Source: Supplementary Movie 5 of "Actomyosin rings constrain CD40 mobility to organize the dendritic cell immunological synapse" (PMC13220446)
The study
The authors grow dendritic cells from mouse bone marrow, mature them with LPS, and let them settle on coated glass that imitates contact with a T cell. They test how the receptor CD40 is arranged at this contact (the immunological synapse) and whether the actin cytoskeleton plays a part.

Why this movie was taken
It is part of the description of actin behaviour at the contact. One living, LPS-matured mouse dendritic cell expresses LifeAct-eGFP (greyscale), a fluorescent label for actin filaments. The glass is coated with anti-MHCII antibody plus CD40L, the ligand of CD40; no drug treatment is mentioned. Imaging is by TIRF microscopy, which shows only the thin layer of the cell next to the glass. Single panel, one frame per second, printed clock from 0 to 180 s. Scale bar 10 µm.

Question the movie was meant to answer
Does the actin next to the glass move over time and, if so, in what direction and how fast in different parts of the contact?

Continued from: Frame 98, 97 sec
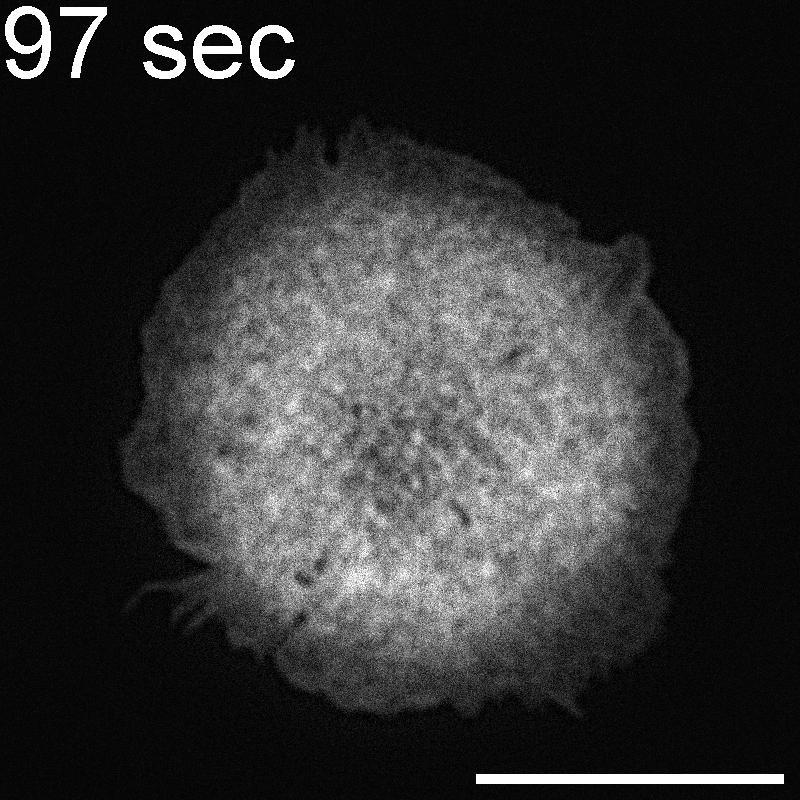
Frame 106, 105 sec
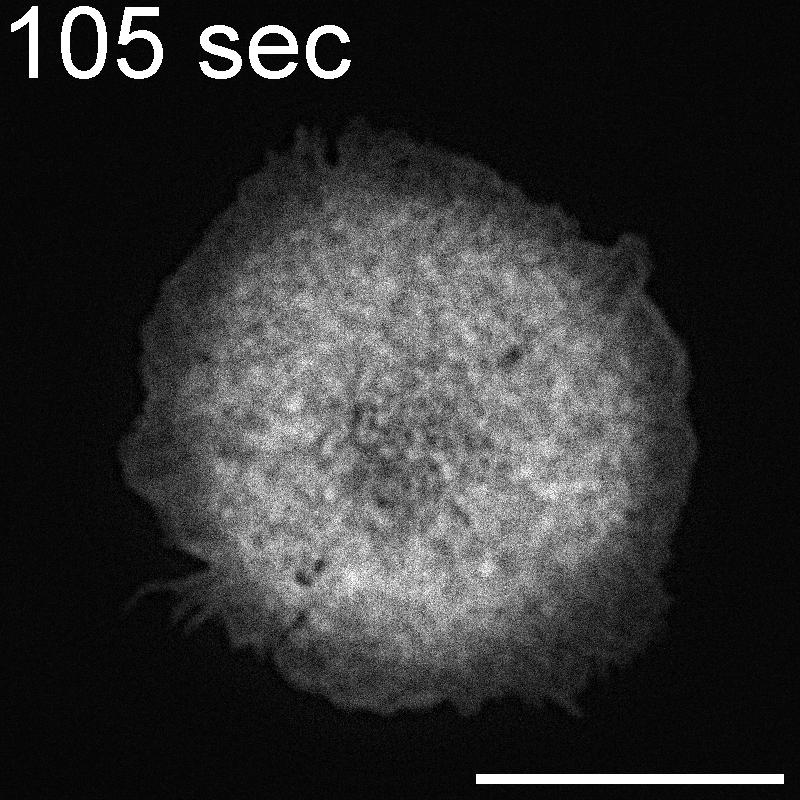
The dendritic cell loosens its radial array and rebuilds the central cortex as short, curved strands around small gaps, so the convergence seen since 80 s appears to be a passing state. The narrow gaps on the side away from the flank fibres lose definition by about 101 s. The focus falls to half its peak contrast by about 102 s and merges into the mesh by 104 s, after roughly 18 s in view. Meanwhile a gap on the opposite edge of this zone deepens and lengthens from about 102 s, with short strands beside it. Fluctuating contractile tension alongside filament turnover could produce this switching, though myosin is not visible here.

Inward flow continues underneath these changes, at about 0.9 µm/min near the edge and 0.55 in the ring, so the array dissolves without the flow stopping. The slit between centre and lower ring pales from about 99 s, first at its rim-side end, but its inner part is still visible at 105 s and has not drifted. Near the flank fibres, a faint line runs centreward from the paired holes at 98 to 100 s, then fades, fitting a brief wake or strain line. The lamellipodial outline holds.

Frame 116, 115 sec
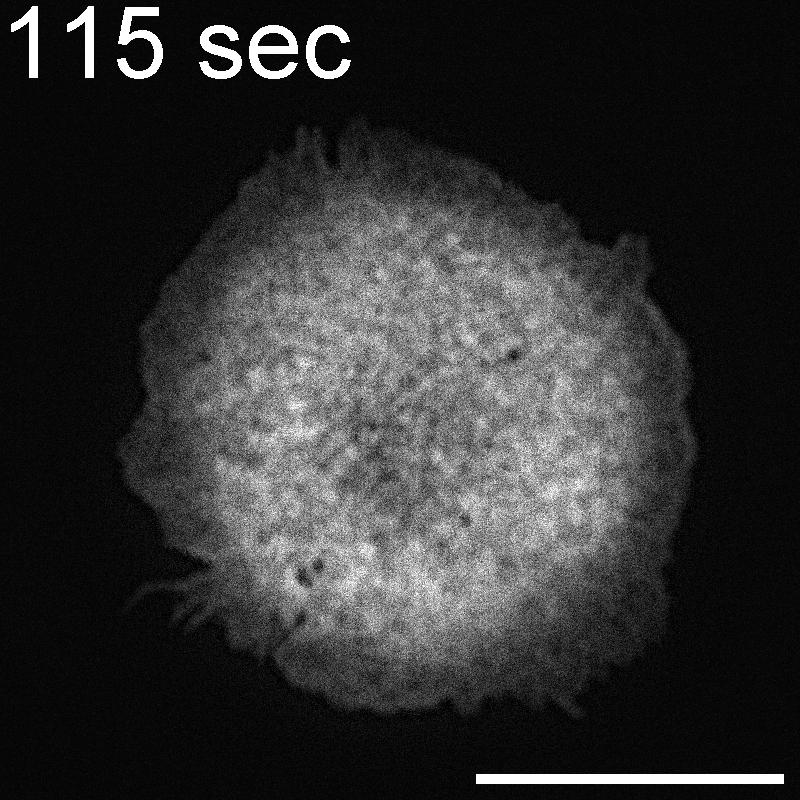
The dendritic cell keeps its central cortex loose, but the sharply bounded gaps seen at 105 s give way to a finer, lower-contrast mesh. The gap at the edge of this zone deepens until about 108 s, then breaks up among short strands by 112 to 113 s. Neighbouring outer holes stay sharp, so defocus is unlikely; filaments have probably reassembled across the gaps, possibly with less contractile tension holding them open.

The slit between centre and lower ring shortens to a compact pit at its rim-side end by about 108 s and remains there, and the hole on the opposite side loses most of its centreward extension. An anchored obstacle with a variable actin-poor wake would behave this way as actin slides past it, although local refilling fits too. The sliding itself is clear in the ring: a bright punctum about 4 µm from the hub moves roughly 0.06 µm inward in ten seconds, matching the 0.4 µm/min of the network around it, while actin near the edge moves at about 1 µm/min. The lamellipodial outline holds.

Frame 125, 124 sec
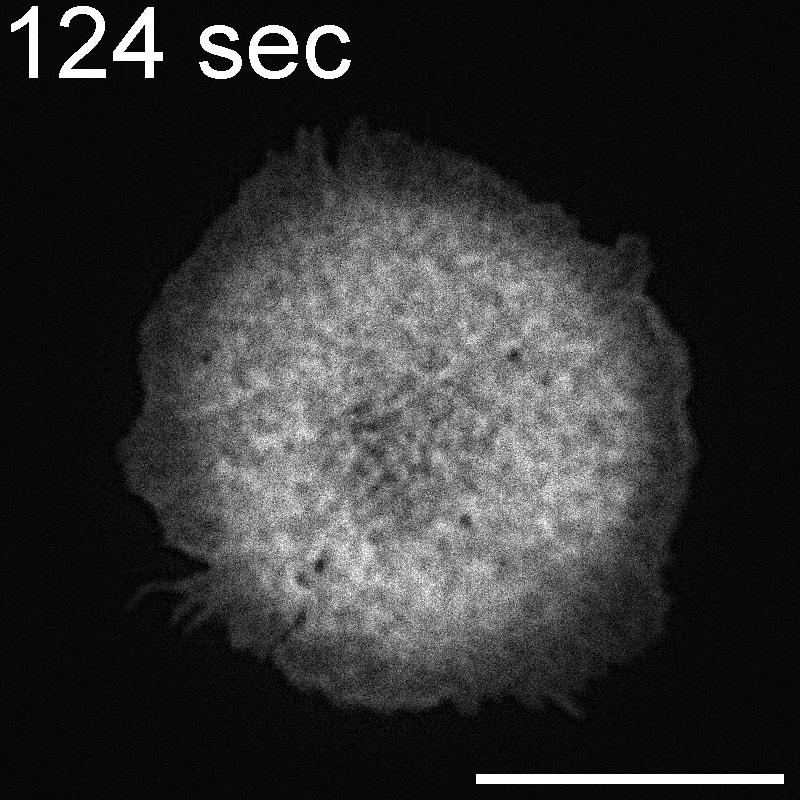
The dendritic cell is putting its central cortex back under directional order, bundling actin into a long straight strand. The strand emerges along the edge of the loose central mesh from about 118 to 120 s and is clear by 124 s. It spans roughly 3 µm from near the hub toward the anchored hole opposite the flank fibres. Beside it, short strands and dark slits regain contrast, several of them roughly parallel, so the fine mesh seen at 115 s was another passing state. Myosin tension pulling filaments taut is a likely cause. The strand appears in place rather than arriving from the ring, but it lies along the direction in which ring actin is moving inward, at about 0.7 µm/min here, so shear against the slow centre could also align filaments.

Near the flank fibres, actin refills the outer of the paired holes, leaving a rimmed outline, while its inner neighbour stays dark. The lower pit stays compact without regrowing its slit. The lamellipodial outline holds, with actin flowing inward behind it at nearly 1 µm/min.

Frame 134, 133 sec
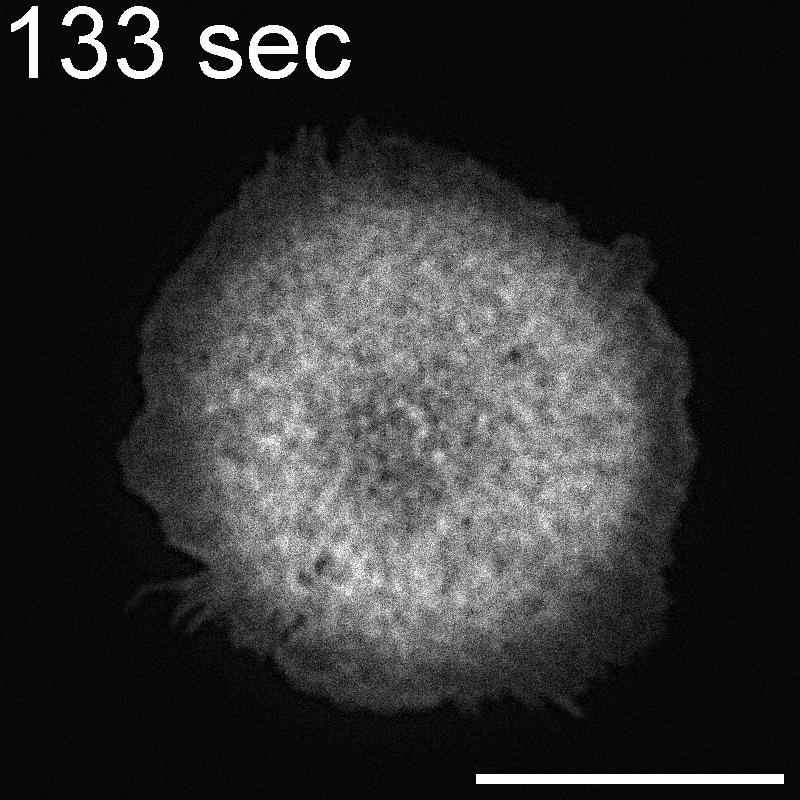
The dendritic cell again dismantles an aligned bundle and builds compact actin structures in the central cortex. The long strand loses continuity by about 127 s, within roughly ten seconds of emerging, while the hole near its outer end stays put, so the strand was another transient bundle. A bright punctum near the hub is distinct by 126 s, and a curved strand about 1.5 µm long sharpens from 128 to 130 s; both persist to 133 s. Local branching by Arp2/3 or myosin-driven gathering of filaments could produce them.

The punctum moves less than about 0.1 µm in seven seconds, as expected so close to the hub, where the inward flow has almost stopped. Beyond this zone actin is still arriving, at about 0.8 µm/min near the edge and 0.6 in the ring. The lower pit narrows and elongates by 128 to 130 s, then becomes shallower by 133 s without closing. The inner hole near the flank fibres also becomes shallower, so actin probably refills both sites in place. The lamellipodial outline holds.

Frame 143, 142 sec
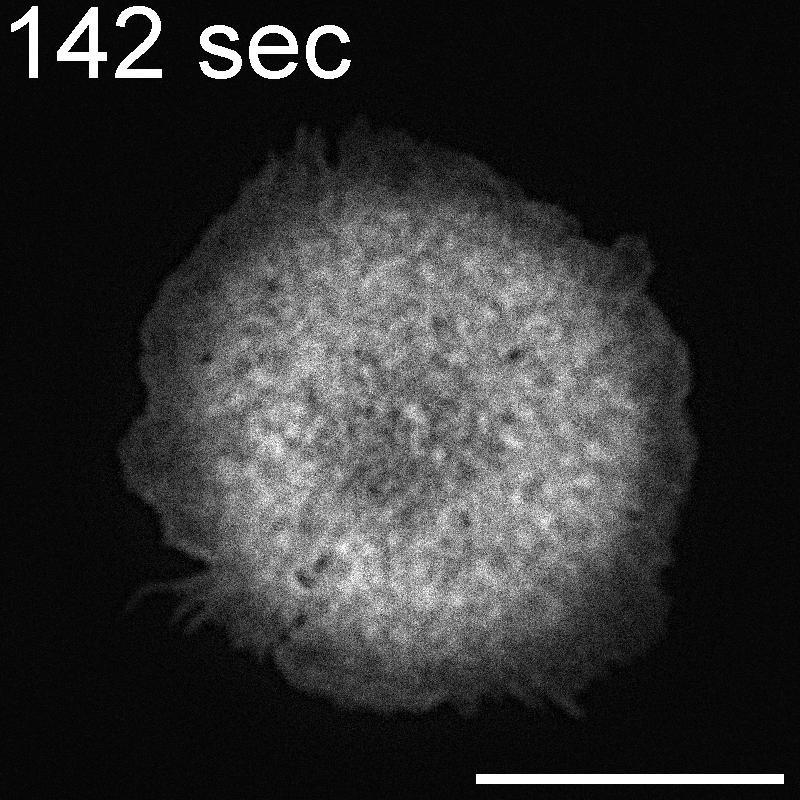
The dendritic cell keeps the hub of its central cortex supplied with compact actin while the strand noted at 133 s breaks down. The curved strand is still recognisable at 136 s, but shortens from about 138 s into a cluster of spots and short pieces at the same site. The nearby punctum weakens, shifting by less than 0.1 µm as it goes. Gaps on the flank-fibre side of the hub blur into a finer mesh by 138 s, probably through local turnover and filament rearrangement.

Some anchored outer sites now change form: the outer of the paired holes near the flank fibres darkens from about 138 s, its inner neighbour narrows and elongates toward the centre, and the radial gaps nearer the rim sharpen. The lower pit stays shallow but recognisable. Centreward elongation fits a wake in the actin sliding inward past these fixed sites, at about 0.55 µm/min in the ring, but radial tension remains possible. The lamellipodial outline holds as actin behind it retreats at about 0.9 µm/min.

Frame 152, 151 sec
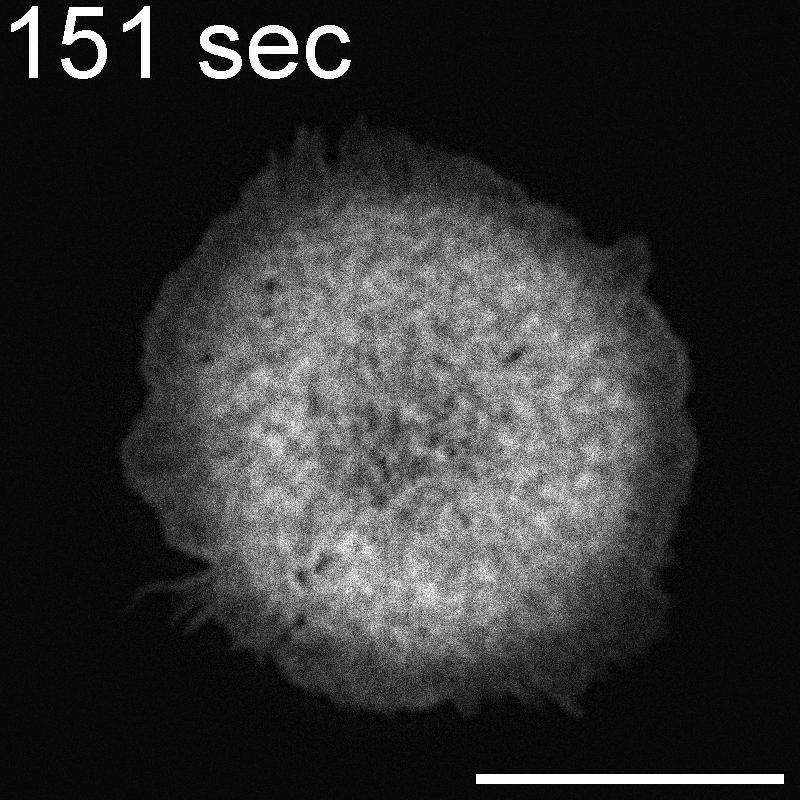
The dendritic cell opens its central cortex again, as the compact actin at the hub disperses and straight strands form at its border. The spot cluster left at 142 s stays bright until about 145 to 146 s, then breaks into weaker fragments by 150 s. Gaps deepen beside it, mainly toward the flank fibres, so filament loss probably outpaces assembly there, or tension pulls strands apart.

A strand 1 to 2 µm long emerges along the edge of the loose zone from about 144 s and is still recognisable at 151 s. It keeps nearly the same position, so it was probably bundled in place. It lies about 2 µm from the hub, just where the inward flow dies out, so its stillness fits the pattern of the whole contact.

Farther out, the hole opposite the flank fibres lengthens along the radius, and the pit near the opposite rim darkens with a smaller gap on its inner side. The outer of the paired holes narrows, while its neighbour keeps its radial stretch. Several sites share this orientation while the ring around them slides inward at about 0.6 µm/min, which suits wakes or radial pull better than random refilling. The lamellipodial outline holds.

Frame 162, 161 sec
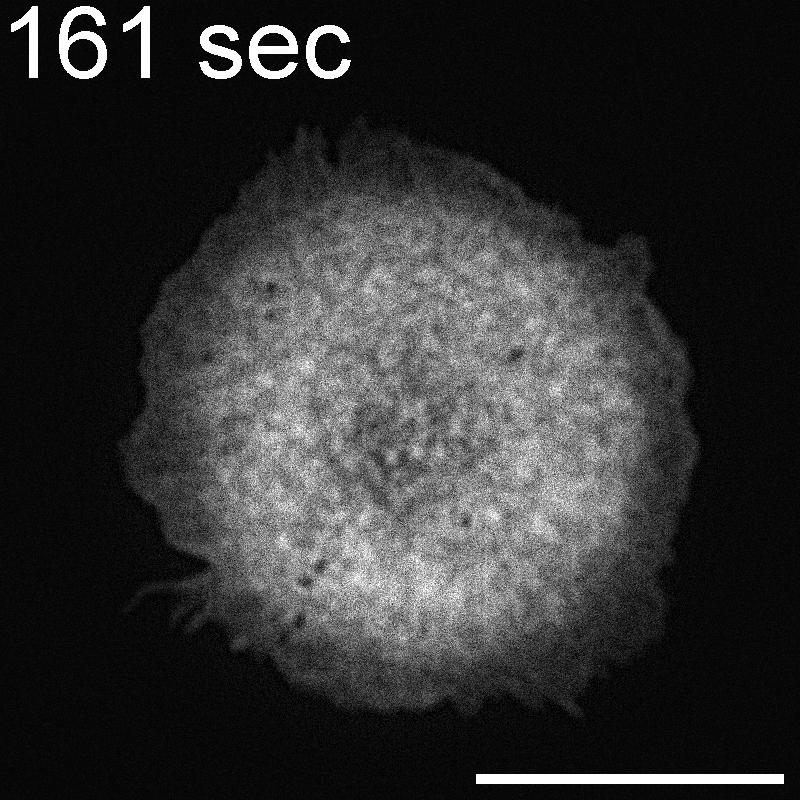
The dendritic cell again replaces aligned actin with compact foci in its central cortex. The strand bordering the loose zone becomes a clear arch about 2 µm long by 153 s, then fades from about 156 s, so it too lasts only about ten seconds. Short bright pieces form among the hub's gaps by 158 s and are a cluster of small puncta by 161 s. Because they appear inside the actin-poor area, where the inward flow has nearly stopped, local Arp2/3 branching or myosin gathering nearby filaments explains them better than direct delivery from the ring.

Farther out, the inner paired hole near the flank fibres loses its radial stretch and becomes compact without leaving its site, while the hole opposite stays slightly elongated. The ring flow has not slackened meanwhile, holding at about 0.6 µm/min, with 0.9 near the edge. Hole shape is therefore no simple gauge of flow speed; local refilling or local tension probably sets it. The lower pit reopens as a compact spot by 159 to 161 s. The lamellipodial outline holds.

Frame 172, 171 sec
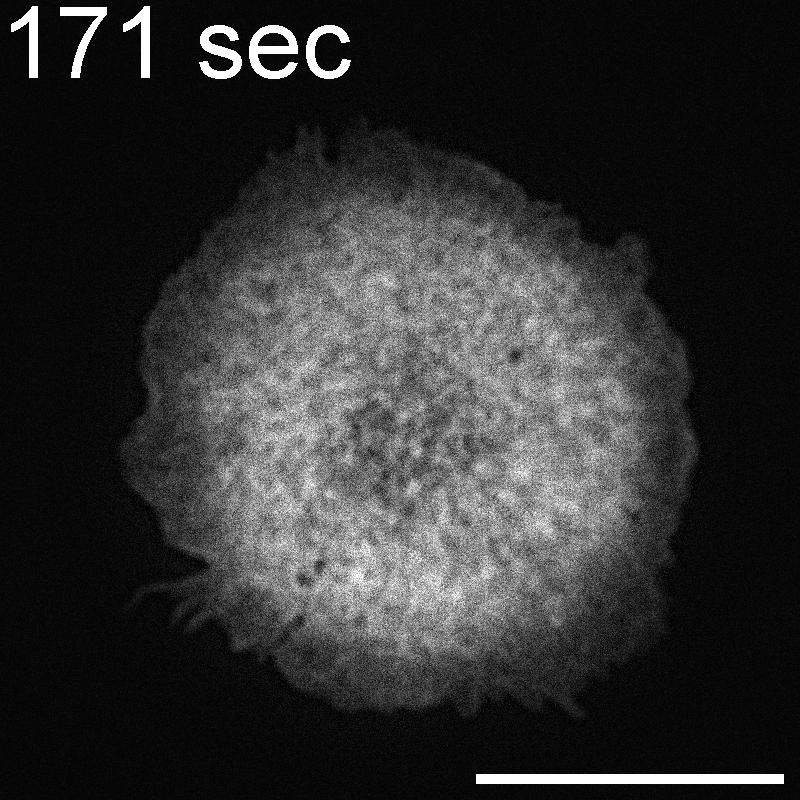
The dendritic cell converts the compact foci at its hub back into a loose, fine mesh, so this cluster also lasts only about ten seconds. The puncta persist to 163 to 164 s beside a forked slit, then give way by 166 s to short, roughly parallel strands. By 169 to 171 s these have become small fragments among many gaps. Filaments probably pass from foci to strands through local rearrangement under tension, with turnover dispersing them, although myosin and Arp2/3 remain unseen here.

The outer sites do not act together. Actin refills the lower pit in place by about 169 to 171 s, while two gaps near the rim by the flank fibres join into a radial slit, and the hole opposite rounds up by 168 s. Their shapes seem to be set site by site, since the inward flow is shared by the whole contact: about 0.9 µm/min near the edge and 0.5 in the ring, as before. The lamellipodial outline holds, so rim assembly still keeps pace with that flow.

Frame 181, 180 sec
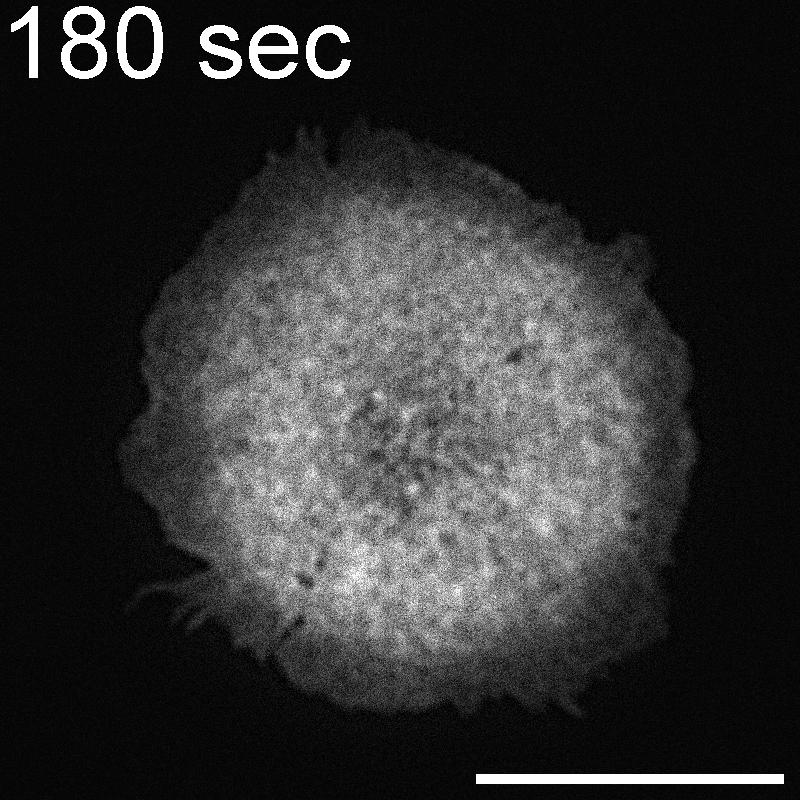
The dendritic cell ends the sequence still rebuilding compact actin foci at the border of its loose central cortex. One punctum, already a brighter piece at 171 s, becomes distinct by about 174 s, and a second emerges across the hub by 177 s; both hold position to 180 s. Within 2 µm of the hub actin shows almost no net drift, so local assembly or gathering of nearby filaments explains them better than delivery from the ring.

The hole opposite the flank fibres stretches again from about 178 s, but mainly toward the rim. A simple wake would trail centreward, so radial tension, local filament loss or an actin-poor stretch arriving with the flow fits better here. The lower pit shows briefly near 174 s, then fades, while a larger gap deepens about 0.8 µm away, nearer the rim. The inner paired hole narrows and its outer neighbour darkens.

The outline has barely changed in three minutes, yet actin flows inward all along it: about 0.9 µm/min near the edge, 0.6 in the ring and almost nothing at the hub. Individual structures last only ten to twenty seconds and move about 0.1 µm in ten, so the flow hides within the turnover.

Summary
The dendritic cell holds a stable, roughly 18 µm contact with the synapse-mimicking glass while its actin cortex flows steadily from rim to centre and is continuously rebuilt. A thin, dimmer lamellipodium surrounds a dense actin ring and a looser central mesh that never empties. The contact area stays within about 1% from 0 to 180 s although actin behind the edge retreats throughout, which implies that filaments added at the rim balance those carried inward.

The central cortex, where the flow stalls, alternates between states. Its gaps shift by 18 s, partly refill by 27 s and open more widely by 37 s. Strands converge from about 77 s, and a compact focus at their hub brightens from 86 s, peaks at 91 to 92 s and merges into the mesh by 104 s. A long strand appears by 124 s and is lost by 127 s, then foci and strands alternate until 180 s. Most such structures last about ten to twenty seconds, fitting rapid filament turnover. Myosin tension and Arp2/3 branching probably contribute, but neither is labelled. Several actin-poor holes in the ring change shape, fill and reopen without leaving their sites, while the network slides past them.

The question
Yes. Actin next to the glass moves inward, along the radius, in every sector of the rim and ring and in every interval of the movie, with no sideways drift. It is fastest just behind the edge, about 0.9 to 1.0 µm/min, slows to about 0.6 in the ring and 0.4 to 0.5 about 4 µm from the centre, and falls to nearly zero within 2 µm of the hub. Speeds stay similar from start to end. Single features agree: one bright ring patch moves about 0.1 µm straight inward from 63 to 72 s, and a curved strand does the same from 37 to 46 s. The steps are small beside the changes in brightness, so the flow is easily missed by eye, and anchored holes do not reveal it. These are average speeds of actin texture in one cell. The gradient resembles T cells, where flow drops from about 6 µm/min at the edge to near zero at the actin-poor centre (PMC4956410), and B cells, at about 2.9 µm/min in the outer and 1.1 in the inner zone (PMC9142150), but the dendritic cell flows more slowly.

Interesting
First, at these speeds actin would take about ten minutes to travel from the edge to the central zone. In the companion movie of CD40-mGFP on the same kind of glass, CD40 gathers centrally over 15 to 30 min in another cell. Flow could therefore help carry CD40, but this movie does not show the receptor. Imaging both labels together, with flow stopped by latrunculin or a formin or Arp2/3 inhibitor, would test it; glass without CD40L would show whether CD40 engagement matters.

Second, actin enters the centre from all sides without building up there, so filaments must disassemble or leave the TIRF layer. The hub's short-lived foci and bundles, including the aster-like focus of 86 to 104 s, form in this stalled zone. They may be pulsed actomyosin contraction or bursts of Arp2/3 nucleation. I am sure of the structures, unsure of the mechanism. Labelled myosin, blebbistatin and CK-666 could separate these, and a centrosome marker would show whether the hub lies beneath it.

Third, actin-poor holes stay fixed in a moving network. They could mark lifted membrane, adhesions or docked organelles that exclude cortex. Some stretch centreward like wakes, but at 178 to 180 s one stretched mainly toward the rim, so wakes alone do not explain them. I am confident of their fixed position, not their identity. TIRF with a membrane dye, interference reflection and labelled vinculin or CD40 would separate these.

